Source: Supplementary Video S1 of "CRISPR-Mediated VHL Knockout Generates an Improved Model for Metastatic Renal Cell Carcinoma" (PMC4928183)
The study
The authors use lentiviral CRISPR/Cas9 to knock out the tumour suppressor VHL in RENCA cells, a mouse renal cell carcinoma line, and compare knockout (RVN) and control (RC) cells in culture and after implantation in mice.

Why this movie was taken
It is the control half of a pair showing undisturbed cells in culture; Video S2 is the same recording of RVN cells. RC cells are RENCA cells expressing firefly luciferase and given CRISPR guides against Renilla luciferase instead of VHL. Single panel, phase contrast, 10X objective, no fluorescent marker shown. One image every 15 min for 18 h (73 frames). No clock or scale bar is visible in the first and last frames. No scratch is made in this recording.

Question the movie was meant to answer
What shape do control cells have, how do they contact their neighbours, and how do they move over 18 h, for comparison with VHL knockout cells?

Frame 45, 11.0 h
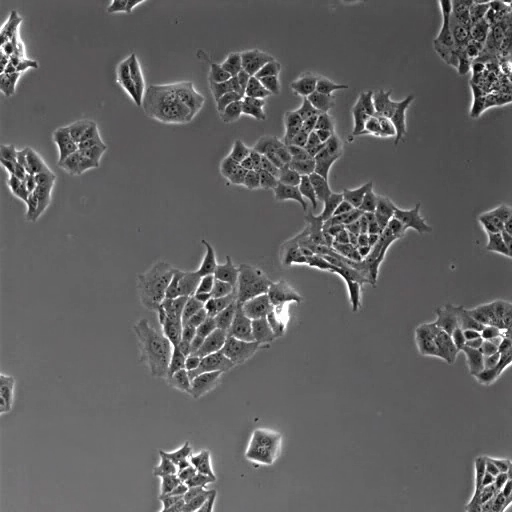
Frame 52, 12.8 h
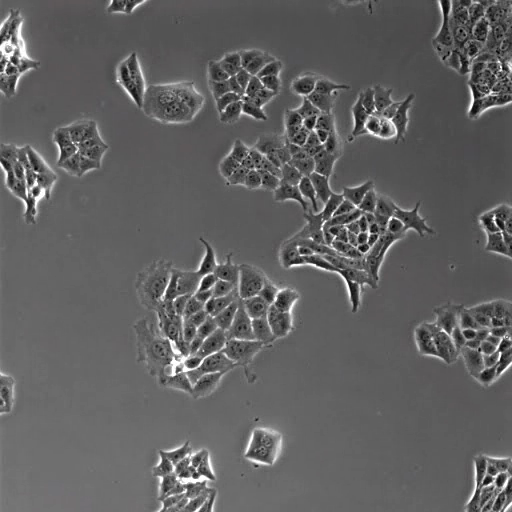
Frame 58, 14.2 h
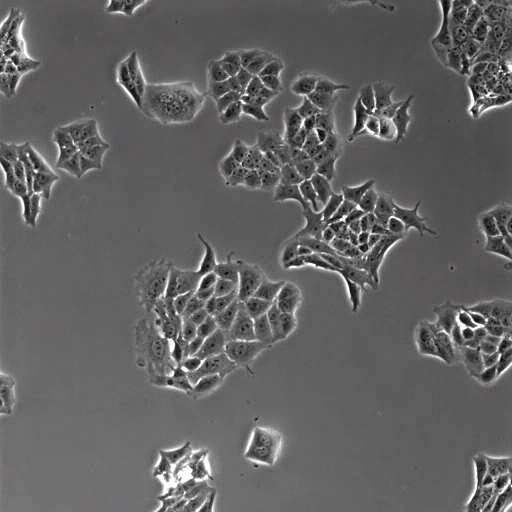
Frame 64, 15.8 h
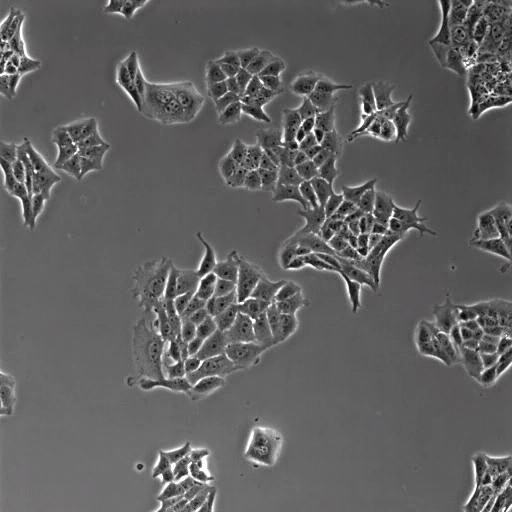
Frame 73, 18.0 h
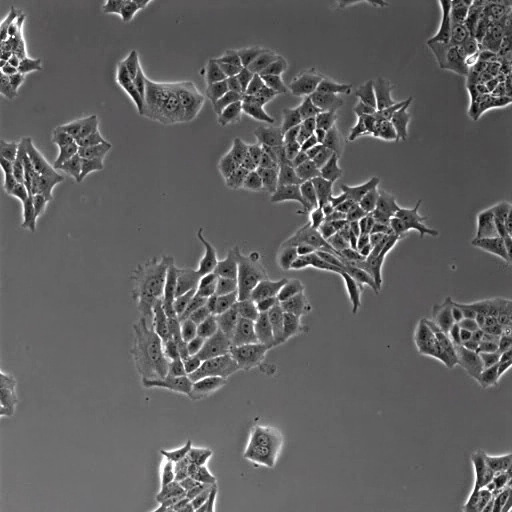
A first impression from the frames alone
A cell border fades without rounding, leaving three nuclei in what looks like one cytoplasm. Frames: a bright border separates the two cells for the first half of the movie, fades from about 11.5 h and is not clear at 14.2 h or later. The cells stay flat and no mitotic rounding is seen there. Elsewhere, borders lost around rounding cells usually return within 1-2 h. Inference: cell-cell fusion, late regression of an incomplete cytokinetic border, or simple overlap. Fusion or cytokinesis failure would be a live route to polyploid giant cells in unperturbed control carcinoma cells, which the background does not mention.

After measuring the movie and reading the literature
A cell border fades; fusion is unproven
In one pair of untreated mouse kidney cancer cells, the bright line between a two-nucleus cell and its neighbour fades without cell division and returns at most faintly, but this movie cannot tell whether the cells fused or the border merely became hard to see.

Whether these two cells fused was not tested and cannot be tested here: the movie has no membrane or cytoplasmic label, and the event is one pair.

What is seen: a flat island near the upper edge holds a cell with two nuclei (A, B) and a one-nucleus neighbour (C). A bright line separates them for the first half of the movie and then fades while both stay flat. Focus, drift and background do not explain it. The line is strongest at 8.5 h and starts to fade at 9-9.5 h, earlier than the first reader said. The upper part goes first, where nucleus A lies against it; the lower part is indistinguishable from cytoplasm at 13.5-14.5 h. From about 16 h a faint line lies beneath C, a few pixels from the old border (ridge 6.0-6.5 against 1.6-4.4 nearby). It could be membrane or a cytoplasmic feature.

How unusual is it? In a rough census of line segments at 9 h, 9 of 60 others later fell below half strength and only 1 of those 9 fully returned. The target fell to 0.29 and ended at 0.34, among the deepest fades. This counts against a simple loss of contrast, though the census confuses moved and faded lines, and one other lasting fade followed cell rounding.

In favour of a surviving border, one central border in an island at the left falls from ridge 25 to 8.7 and returns to 20-31 within hours, so loss of the line need not mean loss of the membrane. Two further examples in my first version did not survive frame-by-frame viewing and are withdrawn. The nuclei do not mix: C stays within about 2 px for 18 h, none crosses the old line, and A moves away from C from 14.5 to 24.6 px. That is suggestive only, since nuclei in a newly fused cell need not gather within hours.

I put a surviving border at about 60%, fusion at 25% and late regression of a division border at 8%. No similar merger was noticed in the three other movies, which were only sampled.

The paper cites this video for cobblestone morphology and shows only stills. Spontaneous fusion of untreated carcinoma pairs, at 0.2-0.4%, is already published in two human lines. Even if proven, fusion here would add only a cell line. A membrane marker would decide it.

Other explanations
Cell-cell fusion (about 25%): FOR, the border opens first where nucleus A presses on it, the rest follows over about 4 h, three nuclei share one outline to the end, and the fade is unusually deep and lasting. AGAINST, the faint late line, no mixing or gathering of nuclei, one reversible fade elsewhere, and a published spontaneous rate of only 0.2-0.4% in two human carcinoma lines. || Late regression of an incomplete cytokinetic border (about 8%): FOR, the two could be sisters and one is already binucleate; in another island borders also fade lastingly after rounding. AGAINST, no division is seen here and the border stands and strengthens for at least 8.5 h. || One cell sliding over the other with its free edge thinning is included in the leading explanation and cannot be separated. || Imaging artefact (under 5%): focus, drift and background do not explain it, but 512-px compressed video limits detection of faint borders.

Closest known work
PMC6721694 (opened at the fusion passages): long-term live imaging of MGC-803 and MCF-7 carcinoma cell pairs; spontaneous fusion about 0.2% and 0.4%, rising to 6.7% and 4.1% after heat shock; average fusion duration 123.5 and 46.9 min. Same: adherent carcinoma pairs merging, including rare spontaneous cases. Differs: human lines, heat stress as the main condition, fusion scored over a series; here one mouse pair, unproven. What would be left as new, if fusion were shown, is only the cell line and the binucleate partner. PMC9957731 (opened at the fusion passages): membrane- and nucleus-labelled polyploid giant cells in ovarian carcinoma organoids; nuclear fusion and division without cytokinesis. PMC5923373 and PMC9172076 (abstracts only): multinucleated giant cancer cells; ovarian cancer cell fusion. No RENCA fusion paper appeared in two searches.

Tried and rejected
(1) WITHDRAWN from my first version: a second control border in island (78,146), said to fall from 16 to 5 and return to 14-17. Frame-by-frame viewing shows the early values were the bright outer edge; a border there appears at about frames 46-64 and was not seen to fade first. (2) WITHDRAWN: Video S2 as a full fade and return. Its border thins but stays visible, and neighbouring cells round up before it brightens. (3) First lower-border path search caught the outer edge; replaced by checks. (4) Tracking of A and B before about frame 28 marked the wrong parts of the rotating pair. (5) Island-wide ridge area mixed nuclei and borders. (6) The border census is kept only as a rough base rate, since its null points score high and at least one loss was a tracking failure. (7) Focus, drift and background rejected as causes.

